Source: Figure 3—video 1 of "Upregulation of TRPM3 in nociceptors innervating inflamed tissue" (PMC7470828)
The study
The authors inflame one hind paw of mice and compare three heat-activated ion channels (TRPM3, TRPA1, TRPV1) in the sensory neurons of the inflamed and control paws, in cell bodies and in skin nerve endings.

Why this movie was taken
It illustrates a new assay for nerve endings. A flap of dorsal hind paw skin, without the neuron cell bodies, is cut from a TRPV1-GCaMP3 mouse, which expresses the calcium sensor GCaMP3 in TRPV1-lineage sensory neurons. It is imaged from the epidermal side by spinning-disk confocal; solutions at 37°C are perfused on the dermal side: agonists of TRPM3 (pregnenolone sulfate + CIM0216), TRPA1 (mustard oil) and TRPV1 (capsaicin), and depolarizing high K+ at the end. Pseudocolour shows GCaMP3 fluorescence normalized to baseline; the text gives no colour key. Single panel; z-average of 11 planes (20–30 µm), recorded at 0.25 Hz (probably 4 s per frame); no clock. Scale bar 50 µm. Whether this skin was inflamed is not stated.

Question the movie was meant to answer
Does calcium change in the skin during the stimuli, and if so, where and when?

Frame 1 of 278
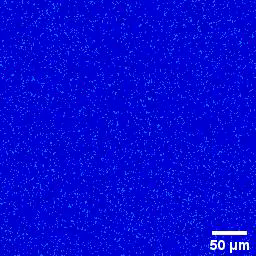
The system is the outer end of the pain and heat pathway: the fine terminals of TRPV1-lineage sensory neurons, which run in bundles through the dermis and branch as thin, unmyelinated fibres toward the epidermis. In the animal, heat or irritants open TRPM3, TRPA1 or TRPV1 in these endings. Cations, including calcium, flow in and depolarize the membrane, and if threshold is reached voltage-gated channels fire action potentials toward the spinal cord. Calcium in the terminal can also release neuropeptides that promote local inflammation. Here the axons have been cut from their cell bodies, so any response must come from channels and calcium handling already in the skin. Agonists will test each channel in turn, and high K+, which depolarizes axons directly and opens voltage-gated calcium channels, will show which fibres are still excitable.

At present the endings appear to be at rest: GCaMP3 stays near baseline throughout the field, with only scattered pixel-scale noise and no continuous line or branch standing out. The baseline seems to have been taken from these opening seconds, so part of this flatness is built in. Because the signal is normalized, a resting fibre looks the same as the tissue around it: the frame shows no calcium rise but cannot show where nerves lie, or how many there are.

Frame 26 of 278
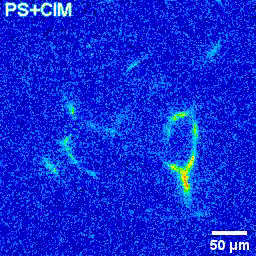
A subset of sensory fibres has now answered the TRPM3 agonists. For almost 30 s after PS+CIM was marked on, nearly the whole field stayed at baseline; GCaMP3 then rose within about 16 s in a forked, looping fibre and several thin segments elsewhere. The frames appear to be averaged over about three time points, so the true rise may be faster. The lag probably reflects drug delivery and diffusion through the dermis, since TRP channels open far faster. One short segment at the field's edge behaved differently: it flared faintly about 16 s before the label and again about 20 s after it, so it can raise calcium without drug and its signal cannot be credited to TRPM3.

Pregnenolone sulfate and CIM0216 both activate TRPM3 in other work (PMC5593506). Calcium here could enter through TRPM3 itself, or through voltage-gated channels once the membrane depolarizes; the movie cannot separate these. Without cell bodies, the fibres still generate the signal locally.

Calcium is highest around the fork and its stem, perhaps because several axons run together there, or because TRPM3 is denser. The loop might encircle a hair follicle, though none is visible. The silent tissue between may still contain unresponsive fibres.

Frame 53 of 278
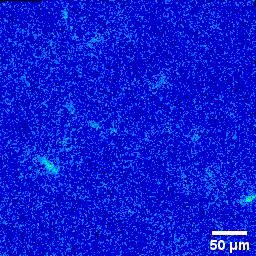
The TRPM3 response came in two waves and has now largely subsided, so these cut endings can still lower their calcium. In the first, the looping fibre stayed high for about 25 s and then weakened, while the branched fibres on the other side rose later and higher and held their peak for some 30 s. The fork's earlier lead was therefore partly timing, not a sign of the most TRPM3. Uneven drug arrival or different channel densities could explain the stagger. The area of raised calcium then roughly halved while PS+CIM was still marked, which suggests desensitization, ended firing or calcium extrusion rather than washout.

As the label disappeared calcium reached a low point, and within seconds it rose again: the fork, the side of the loop and the branched fibres recovered, and an oblique fibre and a thin fibre nearer the edge, both weak before, became strong. This second wave doubled the active area, peaked about 20 s after the label had gone and collapsed over the next 24 s. Lingering agonist acting on recovering channels, or bursts of firing, could produce it. A focus shift could exaggerate the abrupt fall, but one short segment stayed raised through the dip.

That segment and the one at the field's edge remain above baseline. The edge segment also flared before any drug, so its signal may be its own activity.

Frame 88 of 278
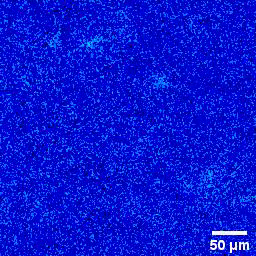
Most endings have returned to rest after the TRPM3 agonists, but at least one keeps raising its calcium with no stimulus label shown. The short segment within the field lost its signal in about 24 s. The segment at the field's edge fell almost to baseline too, rose weakly together with a thin fibre near it, then flared strongly for about 16 s before fading over the next 20 s. It had already flared before any drug, so spontaneous activity in this ending is the likeliest explanation, perhaps helped by leftover agonist. The image border moved during part of this time, so tissue shift may have altered its size, but a shift of a micrometre or two would hardly create a signal that strong.

Elsewhere the recovery suggests that calcium entry has stopped and that the cut fibres can still pump or buffer calcium. It also gives the next agonist a nearly clean baseline.

A few diffuse patches stay weakly above baseline, one of them brightening slowly. They could be endings that have not fully recovered, but their blurred shape and slow drift fit a small focus or baseline offset equally well. Quiet fibres are not necessarily unresponsive: whether they can respond again is untested here.

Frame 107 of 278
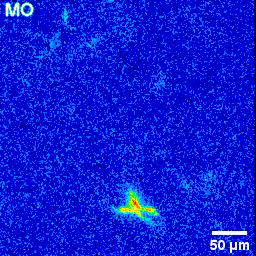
A sensory ending has begun to answer mustard oil, the TRPA1 agonist. Some 12 s after a barely visible rise, GCaMP3 is strong along a three-armed structure about 60 µm across, probably a nerve branch point or crossing fibres. The first trace comes roughly 20–25 s after the MO label appears, a lag similar to that with the TRPM3 agonists and again consistent with slow drug arrival. This structure stayed almost silent under the TRPM3 agonists, so mustard oil has found a different ending first. A short thin segment on the opposite side of the field is only now rising faintly.

Mustard oil opens TRPA1 by covalently modifying its cysteines, so calcium could enter through TRPA1 and through voltage-gated channels after depolarization. At high doses it can also act on TRPV1, so the response alone does not prove TRPA1. The other fibres may lack enough TRPA1 or simply lag.

Shortly before the label, the edge segment rose weakly and then flared for about 12 s, and as it faded a short segment near the same corner flickered. These are further transients without a stimulus, so a brief rise under mustard oil in such an ending could be coincidence.

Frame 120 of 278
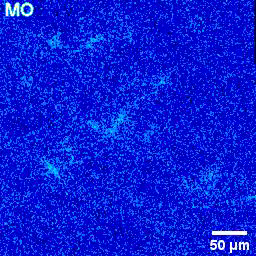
The endings are responding to mustard oil in short, staggered episodes rather than one sustained wave. The three-armed structure held its calcium for about 8 s more, then lost most of it within another 8 s and was near baseline by 24 s, with MO still marked. The faint thin segment opposite also faded, so it was no lasting response. The edge segment then rose and largely decayed within about 28 s; since it flares without drug too, this may not be mustard oil at all. Just now, a V-shaped fibre near the centre and a short segment beside it have risen weakly, within about 8 s of each other. Both also answered the TRPM3 agonists.

Mustard oil's covalent bond to TRPA1 outlasts such episodes, so falling calcium probably reflects calcium-dependent desensitization or the end of firing, followed by extrusion. Focus loss is less likely because the diffuse patches did not fade with the fibres. Brief spontaneous transients remain possible. The newest signals could be later drug arrival or branches of one axon, but their onset is too recent to judge.

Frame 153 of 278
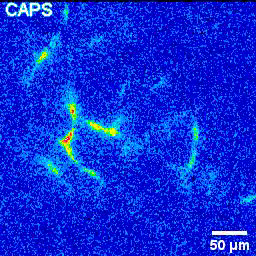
Capsaicin has recruited a first large group of sensory fibres within about 16 s of one another, unlike the short, staggered mustard oil episodes. The last of those ended first: one arm of the V-shaped fibre peaked as its other arm faded, so they may be separate axons or branches. That fibre and its neighbouring segment were almost at baseline by about 24 s later, and apart from weak, brief flickers in the neighbour and the edge segment the field stayed quiet until the CAPS label. GCaMP3 then rose, within 24 s, in a bent fibre some 140 µm long, in a curved fibre opposite and in several shorter segments.

Capsaicin opens TRPV1 directly, and in mouse skin the resulting depolarization also opens CaV2.2 calcium channels in these endings (PMC8425970). Most of the fibres now active, including the bent one, also answered the TRPM3 agonists, and the V-shaped fibre and its neighbour have answered all three drugs. That is consistent with TRPM3, TRPA1 and TRPV1 in the same endings, though bundled axons or mustard oil acting on TRPV1 could also explain it.

Two of the diffuse patches lie along a fibre that now responds, so those are probably nerve-related: residual calcium or slight fibre displacement, rather than a pure baseline offset.

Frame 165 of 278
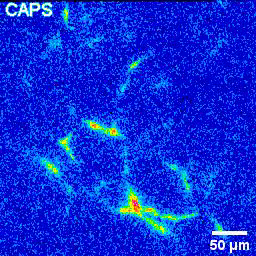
The capsaicin response is passing from fibre to fibre. While the first group lingers or fades, new fibres rise: a curved one at the field's edge peaks, falls within about 20 s and partly rises again some 30 s after its first peak; a short bent one peaks and weakens over about 32 s; and a branched structure, the same three arms that answered mustard oil, climbs to a strong peak in about 16 s and stays high. The area of raised calcium has already fallen by some 40% from its peak, with CAPS still marked.

The bent fibre rises where an earlier curved fibre ended, just as that one fades; together they retrace the forked loop that answered the TRPM3 agonists. The first long fibre likewise loses calcium in its upper part first. Shifts over tens of seconds are far too slow for action potentials, so staggered drug arrival or separate axons are likelier. The short two-spot segment keeps its place and most of its signal, which argues against a field-wide focus change, though local tissue movement remains possible.

The declines under CAPS fit calcium-dependent TRPV1 desensitization, known from other work, followed by extrusion. Capsaicin could also damage endings; high K+ may help tell.

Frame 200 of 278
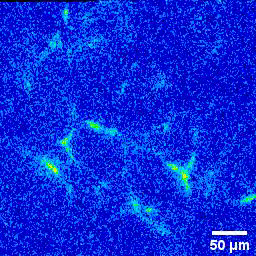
The endings did not simply recover after capsaicin: calcium fell while the drug was still marked, then rose again in two waves with no stimulus label shown. The active area dropped to about a fifth of its capsaicin peak before the CAPS label disappeared, and the three-armed structure lost most of its signal in about 24 s. Desensitization, the end of firing or extrusion therefore explains the fall better than washout. One short segment stayed strongly raised throughout.

About 30 s after the label had gone, a first wave began in the bend of the long fibre, the two-spot segment, the upper bent fibre and a spot beside the three-armed structure, then reached the looping fibre. It peaked at about 50 s and mostly dimmed within 20 s. A second, wider wave followed, adding the oblique fibre near the diffuse patches and the forked stem, now Y-shaped. At its height, roughly 100 s after the label, it covered about 70% as much area as capsaicin had; it is now fading. The edge segment has stayed raised for about 70 s, its longest episode.

Residual capsaicin, which is lipophilic, could keep reopening TRPV1 as it recovers from desensitization, or the axons could be firing in bursts. A smaller rebound also followed the TRPM3 agonists, so the cause need not be peculiar to capsaicin. Tissue or focus shifts could contribute, but the persistent segment and the differing sets of fibres argue against them as the whole cause. These returning signals also argue against widespread loss of function from capsaicin.

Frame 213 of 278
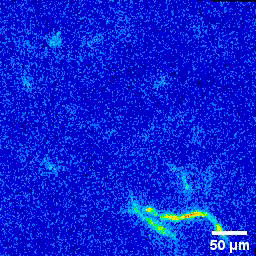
The endings are still active without a stimulus label, but calcium is now concentrated in fewer fibres. The V-shaped bend of the long fibre and the edge segment lost most of their signal within about 28 s, so the edge segment's episode was prolonged but, like its earlier flares, not permanent. The Y-shaped fibre lost calcium in its arms first. Its stem weakened, rose again for roughly 16 s and is now dimming.

Meanwhile, a wavy fibre over 100 µm long, the curved one that rose twice under capsaicin, flickered faintly, dropped out, then became strong within about 8 s and kept rising. A fibre converging on one end rose with it, so they may be branches of one axon or neighbours in a bundle.

High K+ arriving unlabelled would probably raise many fibres together, whereas most here are falling. Recurrent firing or residual capsaicin reopening TRPV1 seems likelier. The shifting image border shows that tissue or registration moved, so fibres entering or leaving focus could contribute, although the diffuse patches stayed steady.

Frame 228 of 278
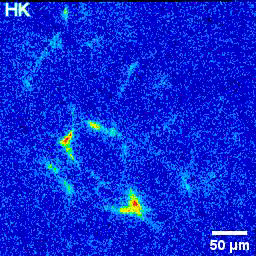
High K+ is now depolarizing sensory fibres directly, and several that were quiet just beforehand are raising calcium. The unlabelled activity ended first: the wavy fibre and its converging neighbour stayed high for about 8 s, then fell close to baseline over the next 24 s. As the HK label appeared, GCaMP3 began rising within about 4 s in the three-armed structure, where those fibres had converged. Within about 20 s it was strong, and a bent fibre, a two-spot segment, a curved fibre and several thin segments had joined in.

Raised external K+ shifts the membrane potential without needing any TRP channel, so calcium probably enters through voltage-gated channels. These fibres therefore remain excitable after capsaicin. The almost absent lag, against 20–30 s with the agonists, might mean that K+ penetrates tissue quickly. The first rise could also be a last burst of the unlabelled activity at that spot, but the later joining of separate fibres is better explained by K+. The stagger may reflect its uneven arrival.

The wavy fibre has not risen again: its sodium or calcium channels might be inactivated, K+ may not have reached it, or it may have left focus, since the image border shifted again.

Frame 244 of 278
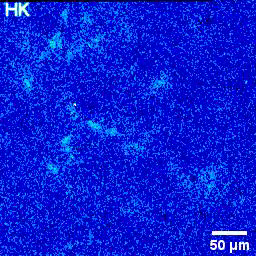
The high-K+ response has peaked and largely subsided, although HK is still marked. Over the first 12–20 s it was still spreading: the second spot of the two-spot segment strengthened, and a thin fibre and small fork between the bent fibre and the three-armed structure rose weakly. At its widest it covered only about half the area raised by capsaicin, and the forked loop barely took part, so some fibres may be less excitable or less well reached. The three-armed structure, one of the earliest to rise, then lost about half of its signal within 12 s and most of it within some 25 s. The bent fibre and two-spot segment declined over some 30–40 s and remain slightly raised.

If K+ is still elevated, sustained depolarization probably inactivates voltage-gated calcium channels, so pumps and exchangers outpace entry; K+ may instead already be washing out. Because K+ bypasses TRP channels, this decline shows that the earlier drops under agonist need not mean TRP desensitization.

Some diffuse patches persist or strengthen slightly as thin fibres fade, so a small focus or tissue shift may exaggerate the loss.

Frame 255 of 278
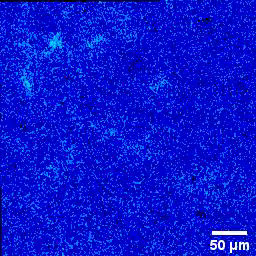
The endings are returning to rest after high K+, with no new fibre rising. The HK label disappears within about 8 s of the previous note. The bent fibre and two-spot segment then lose their remaining calcium gradually over some 30–40 s, leaving one faint spot and a trace barely above noise. Washout should repolarize the membranes and end voltage-gated entry, so this tail probably reflects extrusion and slow release from mitochondria, perhaps with K+ leaving the tissue unevenly. As the decline began under HK, washout continues it rather than starts it.

No rebound has followed so far, some 40 s after the label disappeared. After the TRPM3 agonists calcium was rising again within seconds, and after capsaicin within about 30 s, so the recovery from high K+ already looks different.

Two diffuse patches near the field's edge persist while others dim. The dimming ones may hold residual nerve calcium; the persistent ones fit displacement or a baseline offset better. Tiny spots below baseline and a moving image border also point to tissue shift, which could exaggerate the final loss.

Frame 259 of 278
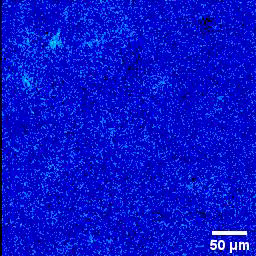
The endings have now all but completed their return to rest: over these 16 s or so no fibre raises its calcium, and the last faint traces left by high K+ sink into the noise. This is the slow end of the recovery, when entry has probably stopped and extrusion is removing what little calcium remains. It is roughly 50 s since the HK label disappeared, a delay at which the first wave after capsaicin was at its height. The quiet is therefore an early sign that the two recoveries differ, unless fibres have become less excitable or are slipping out of focus.

Of the two persistent diffuse patches, one keeps its signal while the other shrinks and weakens slightly. Residual calcium could explain the weaker one, but the image border moves again and below-baseline spots elsewhere enlarge, so tissue displacement is at least as likely. A faint spot appearing only in the latest frame is too brief and weak to call a response.

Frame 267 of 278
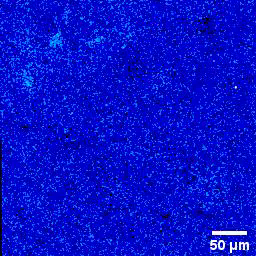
The endings stay at rest: over these 32 s or so no fibre raises GCaMP3 above the noise, so calcium entry and extrusion are probably back in balance at resting levels. Roughly 80 s have now passed since the HK label disappeared, well beyond the delay of about 30 s after which activity resumed following capsaicin. The absence of a rebound is weak support for a drug-dependent cause, such as lingering agonist, rather than a general after-effect of calcium loading. However, the high-K+ response was smaller and shorter, and fibres may now be less excitable or slightly out of focus, so the comparison is not clean.

Of the two diffuse patches, the stronger fades slightly while the weaker holds nearly steady. Below-baseline spots spread over the same period, so slow displacement or loss of focus explains the fading at least as well as calcium being cleared. The lone bright pixel in the latest frame is too small and brief to be an ending responding.

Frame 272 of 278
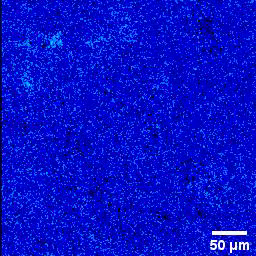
The endings remain at rest: over these 20 s or so no fibre raises GCaMP3 above the noise. About 100 s have now passed since the HK label disappeared, the delay at which the wider second wave after capsaicin was at its height. The continued quiet slightly strengthens the case that the earlier rebounds depended on lingering agonist, but reduced excitability or fibres out of focus could also explain it.

Both diffuse patches fade slowly, and a small below-baseline spot has just appeared right beside the stronger one as the image border shifts. Such a raised-and-lowered pair is what a slightly displaced structure would leave after normalization, though slow fading would also fit residual calcium. The lone bright pixel lasted only as long as a single noisy time point would after averaging in time, and it never extended along a fibre, so it is not evidence of a response.

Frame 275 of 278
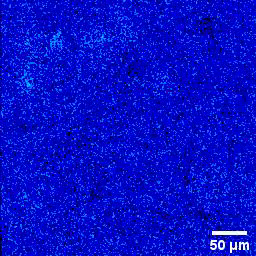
The endings remain at rest: over these 12 s or so no fibre raises GCaMP3 above the noise, nearly two minutes after the HK label disappeared. Entry and extrusion of calcium probably remain balanced at resting levels. This adds little to the comparison with the rebounds after capsaicin and the TRPM3 agonists, since silence alone cannot separate quiet, healthy axons from ones that have become less excitable or drifted out of focus. Below-baseline areas keep spreading across the field, which makes drift or dimming a real concern. Only another stimulus could tell.

The below-baseline spot beside the stronger diffuse patch vanished within about 4 s, as the image border shifted, while the patch itself persisted, slightly weaker. The spot therefore shows brief tissue or registration movement but does not explain the lasting patch, for which slow displacement, a baseline offset or a little residual calcium all remain possible. The other patch has weakened only a little, and neither extends along a fibre as the drug responses did.

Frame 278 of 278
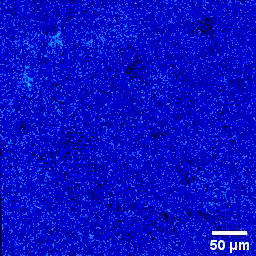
The endings finish the movie at rest: over these last 12 s or so no fibre raises GCaMP3 above the noise, just over two minutes after the HK label disappeared. The two diffuse patches keep their place, faintly, without extending along a fibre, and below-baseline spots spread further, so tissue displacement, focus drift or dimming explains them better than ongoing calcium entry.

Across the recording, calcium rose locally in thin, branching fibres after each agonist and after high K+. The responding fibres overlapped strongly: most that answered the TRPM3 agonists, and nearly all that answered mustard oil or high K+, also answered capsaicin. Cut endings can therefore generate and clear calcium signals without their cell bodies. The timing fits TRPM3, TRPA1 and TRPV1 acting in these endings, but without blockers or knockouts it cannot prove which channel carried each response, or separate TRP entry from voltage-gated entry. The rebounds after the TRPM3 agonists and capsaicin, and the repeated flares of the edge segment without drug, remain unexplained. The final quiet does not show whether the fibres could respond again.

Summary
TRPV1-lineage sensory endings carry heat and irritant signals. When TRP channels open, cations enter and depolarize the membrane, which can recruit voltage-gated calcium channels. GCaMP3 reports the resulting calcium rise. At about 4 s per frame, averaged over about three time points, the cut endings began at baseline, apart from one edge segment that flared before any drug. TRPM3 agonists raised calcium in forked and looping fibres by about 100 s; it fell while they were still marked, rose again after the label disappeared (peak near 185 s) and had mostly subsided by 210 s. Mustard oil, the TRPA1 agonist, then evoked brief, staggered responses in few fibres, including a three-armed structure at about 425 s. Capsaicin, acting on TRPV1, recruited many fibres by about 610 s, with activity passing among them at 660 s. Most of this calcium fell before the label disappeared, then returned in two waves near 735 and 785 s, with a wavy fibre still active at about 850–860 s. High K+ raised calcium by about 910 s in roughly half the area, and this had largely declined by 975 s, with HK still marked. The endings stayed quiet to the end, at about 1110 s. Pumps, exchangers and mitochondria probably cleared the calcium. The cut endings therefore generate and clear these signals without cell bodies.

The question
Calcium does change, locally in thin branching fibres: this movie answers that clearly. Frame 1 is the quiet baseline. Responses follow the TRPM3 agonists (frames 26–53), mustard oil (107–120) and capsaicin (153–165) about 15–30 s after each label, and high K+ (228–244) almost at once. About 80% of the area that answered the TRPM3 agonists, and nearly all that answered mustard oil or high K+, also answered capsaicin. Not every rise is stimulus-locked: calcium returned after two drugs were no longer marked (frames 42–50 and 176–217), and the edge segment flared repeatedly without drug. Frames 259–278 show the return to rest.

Which channel carries each response is only partly answered: there are no blockers or knockouts, and spontaneous transients or focus shifts may contribute. One field cannot compare inflamed with control skin.

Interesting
Calcium rebounded within seconds of the TRPM3 agonists' label disappearing and about 30 s after capsaicin's, when it reached some 70% of the original area, but not within two minutes after high K+. Lingering agonist acting on recovering channels, or burst firing, could explain it. I am fairly sure the activity is real and unsure of its cause. Channel antagonists or tetrodotoxin at washout would separate these ideas.

Calcium fell across many fibres during continued stimulation, even under high K+. Channel inactivation plus extrusion may limit signalling independently of TRP desensitization. Confidence is moderate, because drug levels and focus are uncertain. Longer stimuli with a tracer dye, a calcium-insensitive reference label and calcium-channel blockers would test this.

The same three-armed structure answered mustard oil (frame 107), capsaicin (165) and high K+ (228) but hardly the TRPM3 agonists, and fibres converge there during the later unlabelled activity (213). It could be an ending with TRPA1 and TRPV1 but little TRPM3, or a crossing of separate axons. Confidence in one axon is low. Sparse labelling with faster imaging, and repeating the TRPM3 agonists, would tell.

